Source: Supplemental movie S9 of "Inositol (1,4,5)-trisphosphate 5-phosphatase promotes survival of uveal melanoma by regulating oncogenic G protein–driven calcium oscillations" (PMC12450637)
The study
The authors study INPP5A, a membrane-bound phosphatase that degrades IP3, the messenger that releases calcium from intracellular stores, in uveal melanoma cells carrying constitutively active GNAQ or GNA11. They use live imaging to follow calcium in single cells and test what the enzyme does.

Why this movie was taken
It is the acute inhibitor experiment. MP46 human uveal melanoma cells (GNAQ-Q209L), plated on fibronectin-coated glass, are loaded with Oregon Green 488-BAPTA-1 AM, a dye that brightens when calcium rises; it is shown in grey. One widefield view, 10X objective, room temperature, one image every 10 s. The INPP5A inhibitor YU144369 (100 µM in the matching figure; it also inhibits some other 5-phosphatases) is added to the dish 1 min after imaging starts, at frame 6 of the original recording. The video file repeats some images, so its frame numbers may not match. No clock or scale bar is visible in the two frames checked; total duration is not stated.

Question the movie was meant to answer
Does the calcium signal in individual cells differ before and after the inhibitor is added, and if so, how, when and in which cells?

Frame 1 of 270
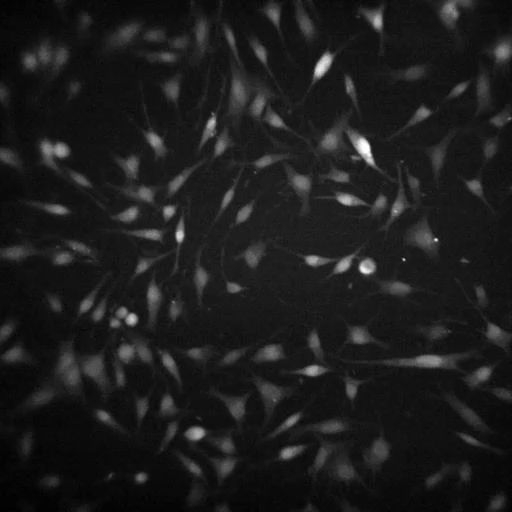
These MP46 melanoma cells carry a Gαq that cannot hydrolyse its GTP, so it should drive phospholipase Cβ without a receptor signal. From other work, that enzyme splits PIP2 into diacylglycerol and IP3, and IP3 opens receptor channels on the endoplasmic reticulum that release stored calcium into the cytosol. Pumps then return calcium to the stores or export it, while INPP5A at the membrane removes IP3's 5-phosphate and ends the message. The experiment asks whether calcium stays restrained in these cells because INPP5A keeps pace with constant IP3 production. If so, blocking it should let IP3 build up and release calcium, as a single rise or as repeated spikes.

The cells are now in their untreated state, before the inhibitor. Most have spread on fibronectin as spindles or multipolar cells with long, thin processes, and a few are rounded, perhaps loosely attached, dividing or unhealthy. Most cell bodies give a modest, fairly even dye signal, while a few spindle cells are much brighter. Those could be caught in a spontaneous calcium rise, but a single-wavelength dye also brightens with heavier loading or a thicker cell body, so one frame cannot decide. Each cell's change from its own baseline will be the useful measure.

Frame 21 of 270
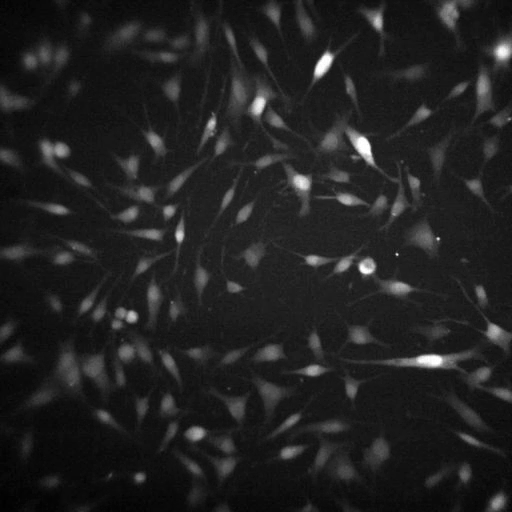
Cells on one side of the field have just raised cytosolic calcium together, after an almost silent baseline. Signals hold steady through frame 18; two cells at the field's edge rise at frame 20, and by frame 21 the long spindle cell, a central multipolar cell, another above it and about a dozen others have brightened sharply. Nearly all lie on the long cell's side, while most cells elsewhere stay level, so a general shift in illumination or focus cannot explain it. In the long cell the rise reaches the processes as well as the thick cell body, suggesting calcium release throughout the cytosol.

Every third frame repeats the one before, so frame 6 of the recording falls near frame 8 here and these rises come roughly 80 s after the addition. IP3 spared from INPP5A has probably crossed the threshold for receptor opening first where the drug arrived first or IP3 production is higher. Calcium then promotes further receptor opening, which would explain the abrupt onset. Loose, out-of-focus cells drift across the dish over frames 15–20, away from the responding side, so fluid disturbance could also contribute. One of the two brightest spindles joins the rise, so its resting brightness was not a calcium peak; the other is too bright to read.

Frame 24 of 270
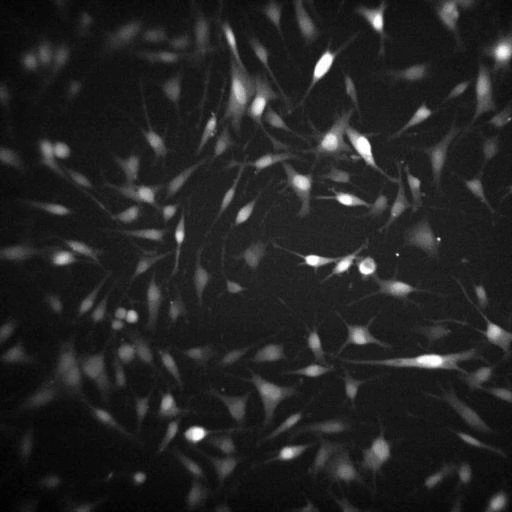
Calcium release is now recruiting more of the population, cell by cell, so that about a third of the cells are elevated by frame 24. The multipolar cell beside the very bright spindle and a broad cell near an earlier responder brighten abruptly at frame 23. By frame 24 a central spindle cell, a star-shaped cell and others follow, while many neighbours stay near baseline.

Recruitment is moving away from the long cell's side: the first responders were all there, and cells of the opposite half are only now joining. Loose cells drifted in the same direction a few frames earlier, so the order probably reflects how the inhibitor spread. Quiet cells remain among the responders, however, so each cell also has its own IP3 threshold, probably set by its IP3 production, receptor number and store filling. Of two touching bipolar cells, one rises one image, about 10 s, before the other, so local messenger spread is possible there. Continued recruitment makes a brief mechanical jolt a weaker sole explanation, without excluding it.

The long cell and the central multipolar cell remain elevated, so release or entry still offsets calcium removal there.

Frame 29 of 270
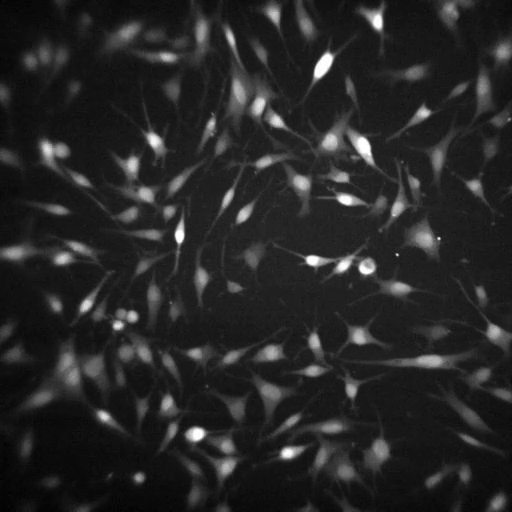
Calcium release has now spread to much of the population, with each cell starting on its own schedule. After no change at frame 25, a narrow bipolar cell, two star-shaped cells and several others rise at frame 26. More follow at frame 27, and by frame 29 a spindle cell and a broad flat cell have joined. Many new responders lie in the previously quieter left half, so uneven mixing of the inhibitor may contribute to the delays, alongside differences in IP3 threshold.

Close neighbours still behave independently: one of three clustered round cells brightens while its partners stay level, and the newly active spindle cell lies beside a quiet one. This argues against strong cell-to-cell coupling there, and shows that some rounded cells can still raise calcium.

Meanwhile, the long early responder has dimmed, although its processes remain visible. Calcium removal now outpaces release there, probably through pump activity together with receptor inactivation or store depletion. The narrow bipolar cell stays high through frame 29, so durations differ too.

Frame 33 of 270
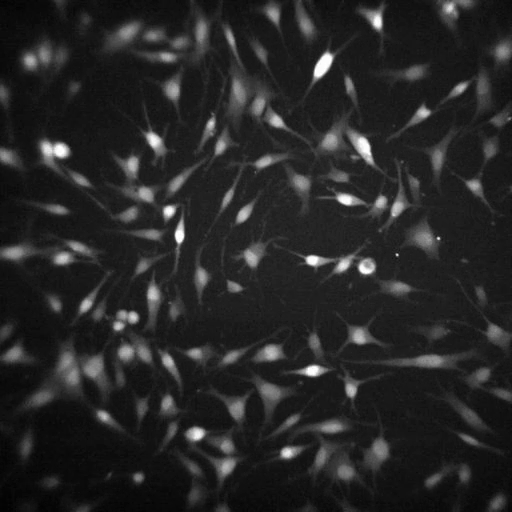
Calcium release is still recruiting quiet cells while the earliest responders recover; together these make this the fullest moment of the response, with nearly four in five cells above their resting level. A spindle cell, a star-shaped cell and a three-cornered cell rise at frame 30. By frame 32 two round cells, a horizontal spindle cell and others follow. The star-shaped cell's fine processes also brighten, consistent with calcium rising throughout its cytosol.

The horizontal spindle cell peaks as the cell just above it dims, again favouring separate clocks. The responding cell in the round trio now looks like its brighter partners only because it rested much dimmer than they did; it is still at more than twice its own baseline. The narrow bipolar cell also stays bright.

The long cell and central multipolar cells recover although Gαq should remain active. If the inhibitor is holding IP3 up, receptor inactivation or store depletion probably ends release. Calcium-activated IP3 3-kinase could also remove IP3 by another route: in GNAQ/11-mutant cells, INPP5A loss raises IP4, that enzyme's product, as well as IP3 (PMC10965444). The long early responder has not risen again, so repeated spiking is not yet shown there.

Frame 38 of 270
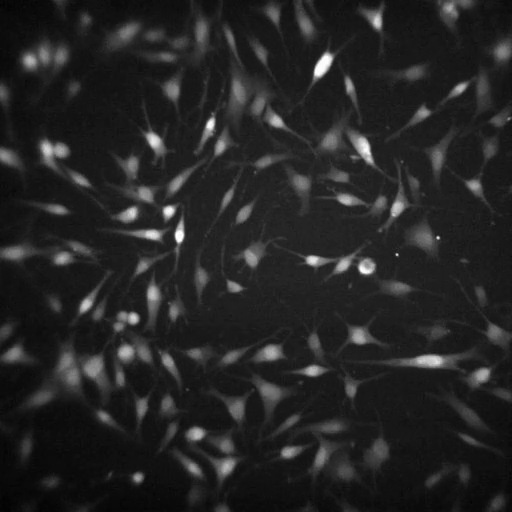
The long early responder has now released calcium a second time, so at least one cell spikes repeatedly. It stays dim through frame 37, then brightens abruptly at frame 38, most strongly in the cell body but also along its processes. Its first rise was evident at frame 21; with the repeated frames discounted, the two are about 110 s apart.

A second release means its stores were not exhausted. Its IP3 receptors have probably recovered from inactivation, and pumps have reloaded the stores while IP3 remains high enough to fire them again. That fits sustained IP3 better than a single jolt from adding the inhibitor.

Elsewhere cells keep their own timing. A tapered spindle and an upper bipolar cell rise at frame 36, and an oval neighbour of the tapered cell follows at frame 38. The bright round cell in a touching pair falls at frame 35, and the horizontal spindle at 36. The narrow bipolar cell stays bright throughout, so sustained and repetitive responses coexist.

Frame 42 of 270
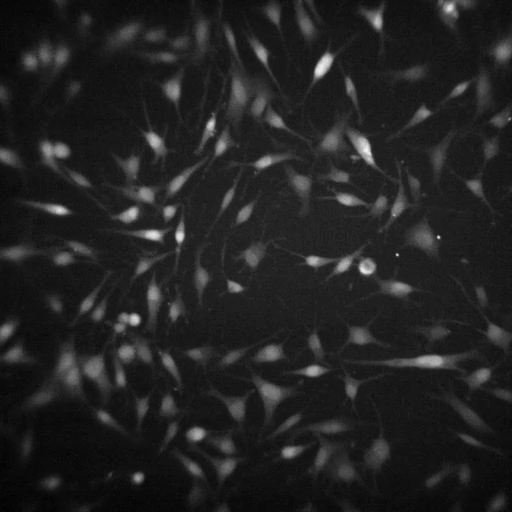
Calcium removal now prevails in many recent responders, while release starts in other cells, so activity keeps turning over instead of settling into a shared plateau. The small round cell just above the tapered spindle, high since frame 32, falls sharply at frame 39, whereas the oval neighbour that rose at frame 38 stays up. The narrow bipolar cell beside them declines gradually through frame 42, so its long response is ending too. These different decay rates probably reflect how long each cell's IP3 receptors stay open and calcium entry continues against the pumps.

New rises are scattered: an upper bipolar cell brightens at frame 39, a broad spindle below the bright round cell at frame 41, and a horizontal cell above the centre at frame 42. A slender cell left of centre flashes at frame 41 and is back down at frame 42, so some responses span barely one 10 s sampling interval and others may be missed. The long cell's second rise is also easing, though most cells dim by 3–4% together at frames 41 and 42, so small declines there should not be overread.

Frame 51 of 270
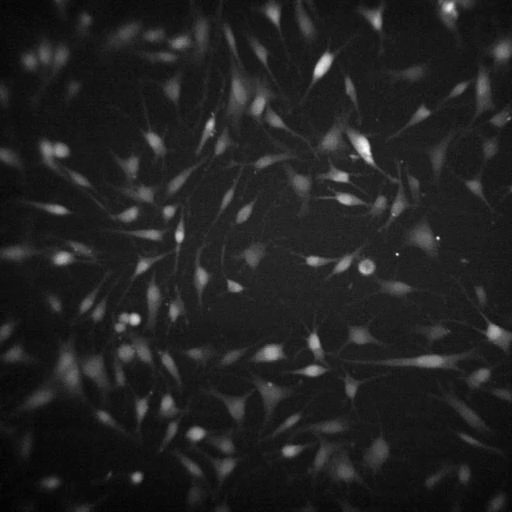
Recovery now outpaces recruitment in the left half, while release continues in cells that were near baseline at frame 42. A tapered spindle falls by frame 44 and a horizontal spindle by 45, and several star-shaped and broad cells fade more slowly. A compact bipolar cell beside the tapered spindle stays bright, so the drop is not just the small shared dimming. Those cells' IP3 receptors have probably closed, letting pumps clear calcium.

New rises are again staggered. An oval cell in the upper cluster brightens over frames 45–47, and a small cell near the left edge and an upright cell below the centre both jump at frame 48. By frame 51, a multipolar cell at the right edge and a cell with fine processes right of centre have joined; a tall cell above the first rose at 48. The left-edge cell goes from rest to its peak within one 10 s interval and then eases slowly, the shape expected when calcium itself promotes further receptor opening and pumps then clear it. The oval, upright and tall cells had all fired in the first wave, so repeats are no longer confined to the long cell. The long cell's second rise is still easing, with no third yet.

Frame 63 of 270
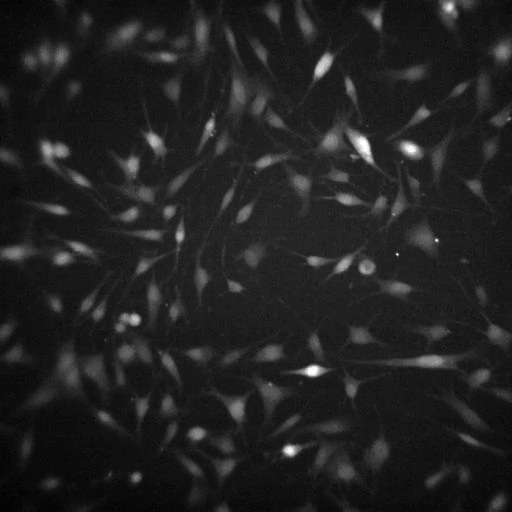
The long early responder has released calcium a third time, so it is now oscillating. Its cell body, still low at frame 53, brightens by frame 55 and then eases. Rises at frames 21, 38 and about 55 are almost evenly spaced, suggesting a fairly steady cycle of IP3-receptor opening, inactivation and store refilling. Constant Gαq-driven IP3 production with reduced breakdown could sustain this.

Other cells keep separate schedules. A bipolar cell right of centre peaks at frame 55 and is down by 57, while its small neighbour is high only at frames 59–61. That order could reflect messenger spread, but one pair cannot show it. A compact cell near the lower edge rises at frame 57 and stays high, and the horizontal bipolar cell below centre is high at frame 63. The upright cell and right-edge multipolar cell have recovered.

A bright oval cell beside the very bright spindle at frame 63 had no visible body there before, so it is probably a loose cell drifting in rather than a calcium response.

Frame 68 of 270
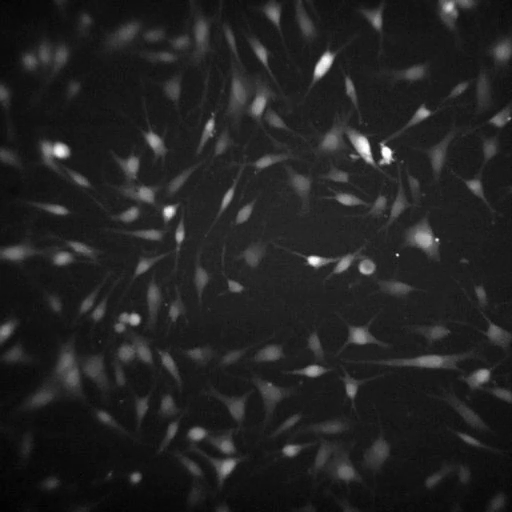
Calcium release has restarted in many cells while the latest responders recover, so the population is firing more again after a quieter spell: about a third of the cells are high, against about a seventh near frame 48. The compact cell near the lower edge drops between frames 64 and 65, and the horizontal bipolar cell below centre has recovered by frame 68. At frame 66 an oval cell in the upper cluster, one round cell of the touching pair at left and a lower star-shaped cell brighten. By frame 68 a broad cell at right has joined, mainly in its thick body.

The two touching bipolar cells near the centre fire in turn: one brightened weakly at about frame 62 and is already declining, and the other climbs strongly over frames 66–68. That order could reflect messenger spread, but the roughly 30 s delay and the weaker leader also fit separate clocks. The long cell shows no fourth rise; its earlier spacing would predict one near frame 72.

The bright oval newcomer jumps toward the very bright spindle at frame 65 and now looks ragged, supporting a loose, probably damaged cell rather than a calcium response.

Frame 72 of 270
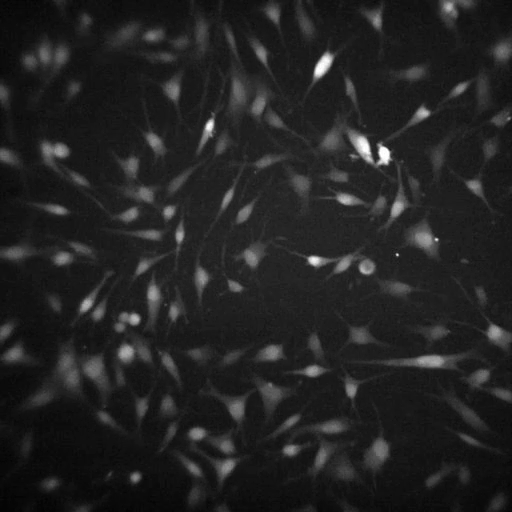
A second population-wide surge of calcium release is under way: about two in five cells are high at frame 72, the largest share since the first wave peaked near frame 33, about 260 s earlier. Onsets are spread over many frames and over both halves, without the first wave's sweep across the field. This probably means that many cells recruited together have reloaded their stores at similar rates, and drift out of step as their own cycles take over. The long cell takes part, with a fourth rise that peaks at frame 71, about when its earlier spacing predicted, though it is only about a third above the preceding low.

Durations still differ. The large round cell below the round trio and a horizontal cell below the centre both rise at frame 69, but the horizontal cell eases by frame 72 while the round cell stays high. An oval cell beside the compact bright cell is high only at frame 69. The bright round cell of the touching pair, high since frame 66, recovers by frame 71, its third response. A star-shaped central cell is up by frame 71. A slender cell and two tall spindles follow at frame 72; the slender cell's close neighbour stays level, so the clustered timing may be coincidence rather than messenger spread.

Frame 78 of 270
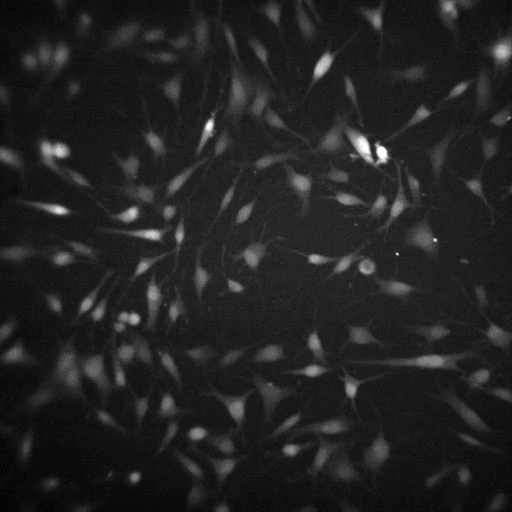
The second surge is ebbing, with under a third of the cells still high, and repeated release clearly extends beyond the long cell: the upright cell below the centre, which was up at frame 48 and had recovered by 63, rises again at frame 74 and stays raised at 78. That interval of about 26 frames, 170 s, is longer than the long cell's roughly 17-frame, 110 s cycle. Each cell probably sets its own period through IP3 production, receptor recovery and store refilling. The long cell's fourth rise has returned to its low by frame 78, completing another cycle, smaller than the last.

Onsets are staggered again. A horizontal spindle at left rises at frame 74 and stays high, while a second one nearby jumps only at frame 77, beside a level upright neighbour. A broad multipolar cell above the centre follows at frame 78.

Removal wins elsewhere. The large round cell and the broad cell at right fall by frame 75, and the left member of the touching bipolar pair, high through 76, is falling at 77–78. Continued turnover fits persistent IP3 drive, with fresh release offsetting recovery.

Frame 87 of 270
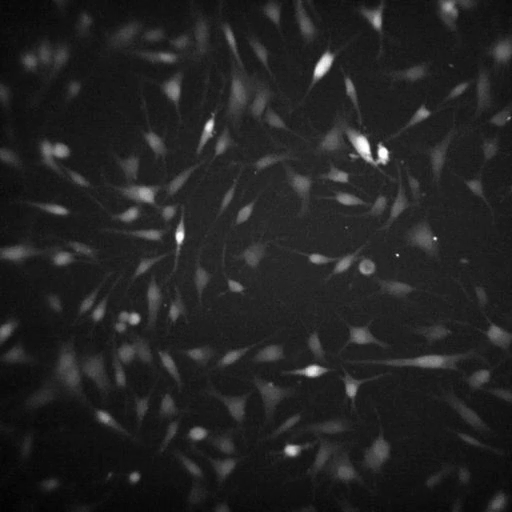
Individual cells are now repeating their calcium release after similar pauses, so oscillation extends further through the population. The compact cell near the lower edge, which rose at frame 57 and fell by 65, is high again by 81 and eases slowly through 87. The horizontal bipolar cell below the centre, high at 63, brightens again at 86. Both repeat after about 24 frames, close to the upright cell's 26 and slower than the long cell. The long cell brightens only slightly around frame 83, about a tenth above its low, so it may have completed another cycle with little release. Sustained IP3 would support such cycles, with receptor recovery and store refilling probably setting each period.

At left, the upright spindle that was level at frame 78 rises at 81–83 and stays near its peak, while the second horizontal spindle beside it stays high until 83 and falls by 84. Messenger spread is possible, but the delay also fits an independent approach to threshold. A broad cell above them jumps at 87. The central star-shaped cell has recovered, so turnover continues.

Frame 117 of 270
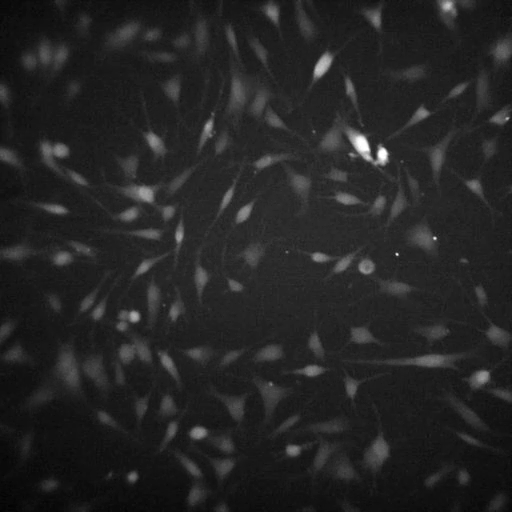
Calcium release has settled to a lower level, with about a fifth of the cells high at once, but oscillation continues. The long cell is its clearest case: after the faint rise near frame 83 it brightens distinctly at 96 and again at 111, about 15 frames, 100 s, apart. Its receptors and stores therefore still cycle at nearly the early pace, slightly faster if anything.

Other cells vary. The compact cell near the lower edge, the horizontal bipolar cell and the upright spindle at left all fall by frame 92. The horizontal bipolar cell returns at 113 in a spike lasting about 10 s, 27 frames after its last onset; the compact cell has not returned by 117, so its pause has lengthened. A broad cell in the row below the centre is high at 90–97, one round-trio cell at 92–97, and a three-cornered cell spikes twice between 107 and 111. The large round cell below the trio peaks again at 98, about 29 frames after its previous rise. The broad cell that jumped at 87 stays high throughout, so a sustained rise coexists with repetitive ones.

Partial store depletion, receptor desensitization or falling IP3 could lengthen pauses in some cells. Resting dye signal is also falling, which makes rises look weaker but would not by itself space them out.

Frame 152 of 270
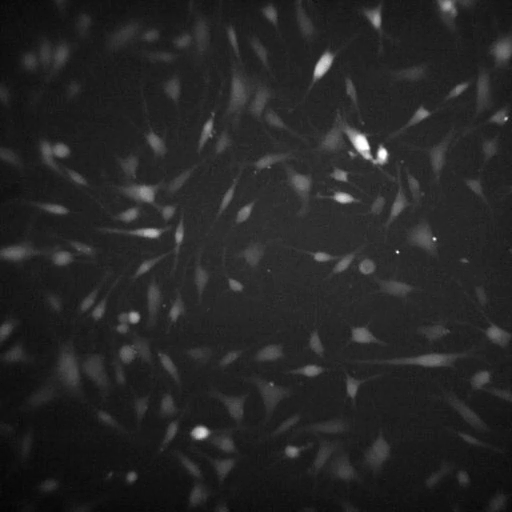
Calcium release continues at a steady, sparse level, about one cell in six at any moment, with individual cells still cycling. The long cell rises again at frames 125 and 140, keeping the 15-frame, 100 s spacing of its rises at 96 and 111, each about half above its low. It is thus a persistent oscillator, and its receptor and store cycle has hardly slowed.

Other cells have longer pauses. A lower star-shaped cell is high at frame 123. The upright cell below the centre rises at 125, about 21 frames after a rise near 104. By frame 129 one round cell of the left touching pair and the left member of the touching bipolar pair have risen, while that bipolar cell's partner stays level. The broad cell in the row below the centre rises at 132, about 42 frames after its last onset and with no spike between. The compact cell with a short process near the lower edge returns at 135, after a 54-frame pause instead of its earlier 24.

Stores can still refill: by frame 152 a round lower cell, two horizontal spindles and a left-edge cell are high. Slower receptor recovery, slower refilling or less IP3 could explain the longer pauses. Resting dye signal has fallen by about 30%, probably by bleaching or leakage, so later spikes look dimmer than equal early ones.

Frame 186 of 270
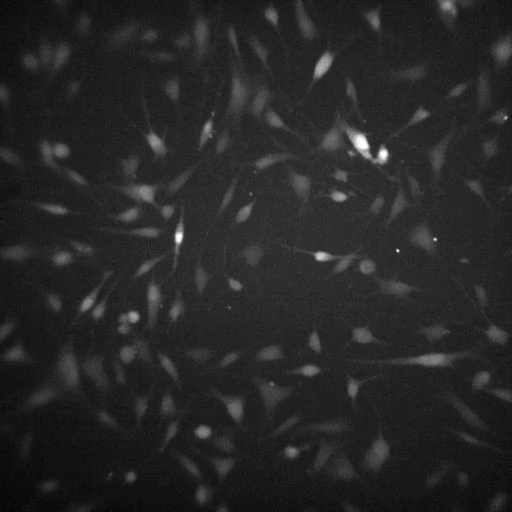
Calcium release remains sparse but steady, and individual cells still reload and fire again, so the quiet look reflects long, unsynchronised pauses rather than exhausted stores. The long cell keeps its clock, rising at frame 156 and again at 171–173, 15–17 frames apart, and is beginning to brighten once more at 186. The round lower cell, high at frame 152, recovers by 158, stays low through 175, peaks again at 180 and has fallen by 186. Its interval of about 30 frames, 200 s, is twice the long cell's, so different cells hold different periods under the same treatment. The horizontal spindle at left also recovers by 158 and does not repeat.

Other cells take isolated turns. A small lower-left spindle is high at 169 and recovers by 180, as a broad upright cell above the round trio rises. By 186 the upright spindle at left is very bright, about 100 frames after its last onset and with no spike between, so strong release remains possible after an 11-minute pause. The left member of the touching bipolar pair rises from 182 while its partner barely changes, favouring separate IP3 thresholds, probably with cell-specific receptor recovery and refilling.

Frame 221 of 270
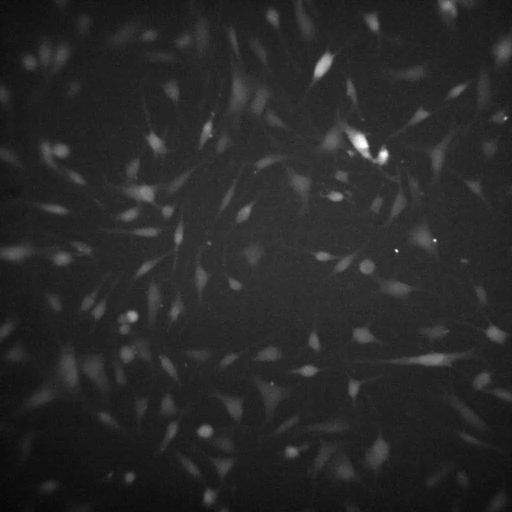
Single cells still reload and fire against a mostly recovered population, at much the same sparse rate as over the preceding interval. The long cell rises again near frames 188, 200 and 216, close to its usual spacing but now only about a fifth to a quarter above its low, so its clock outlasts the size of its rises. The round lower cell gives a small rise near 209–210, about 30 frames after its last. The very bright upright spindle stays high at frame 192, drops by 198 and does not return by 221. The left member of the touching bipolar pair and a slender spindle above the round trio also recover by 198.

Other releases are scattered. One round cell of the left touching pair and the upright cell below the centre are high at frame 192 and down by 198; both fired earlier, so their stores can still refill. A small round cell beside the broad multipolar cell rises at 203–209 while that neighbour barely changes, again favouring separate IP3 thresholds. The compact cell with a short process is high at 204–213.

The left-edge cell rises at 201 and again at 219, so short cycles persist there. Continued IP3 production probably sustains these spikes, with receptor recovery or store refilling limiting how often each cell fires.

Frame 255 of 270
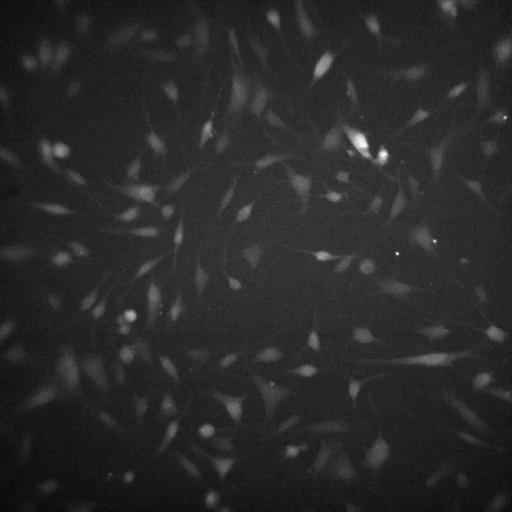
Single cells keep reloading and firing on their own schedules, though the share that is high has eased to about one in ten, and some slow cycles are repeatable. The round lower cell rises at 237; with its onsets near 149, 180 and 209 this makes a period of 28–31 frames, about 200 s, with no cycle skipped. The left member of the touching bipolar pair is high from 240 and still raised at 255, after onsets at 129 and 182, a period of 53–58 frames. Receptor recovery or store refilling probably sets these different periods. This time its partner brightens weakly over the same frames, so messenger spread or coincident timing is possible there. The long cell shows only a faint rise near 231, as its cycles become hard to resolve.

The large round cell below the round trio also fires at 236–238, and the broad cell in the row below the centre is high at 237–244. One trio cell follows at 243–245, then a tall spindle and a three-cornered cell at 249–255. The left-edge cell fires at 245–248 and has recovered by 255. Such late, repeated spikes fit sustained IP3 production better than a lingering disturbance from adding the inhibitor.

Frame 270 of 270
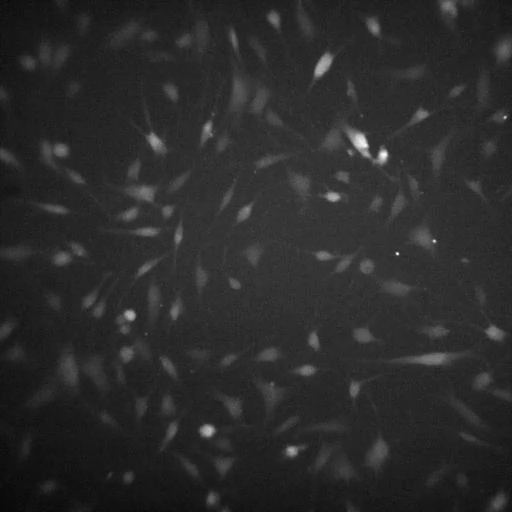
Calcium release and recovery are still alternating in single cells as the recording ends, about 30 min after it began. The round lower cell stays low through frame 267 and is bright again at 270, 33 frames after its onset at 237. The large round cell below the round trio is raised over 261–267, about 25 frames after its last rise, and has fallen by 270. Both intervals are close to the 24–31 frames, 160–200 s, seen earlier, so receptors and stores still recover at that pace in some cells. The compact cell with a short process fires from 261 and is easing, while the three-cornered cell and the left bipolar partner have recovered. The long cell shows no clear spike now.

Cells thus go from a nearly silent baseline through a near-universal first rise and a weaker second surge to sparse, unsynchronised spiking. That fits INPP5A normally holding IP3 below threshold under active Gαq, with receptor and store state probably timing each cell. This movie alone cannot exclude effects of addition, solvent or inhibition of other 5-phosphatases.

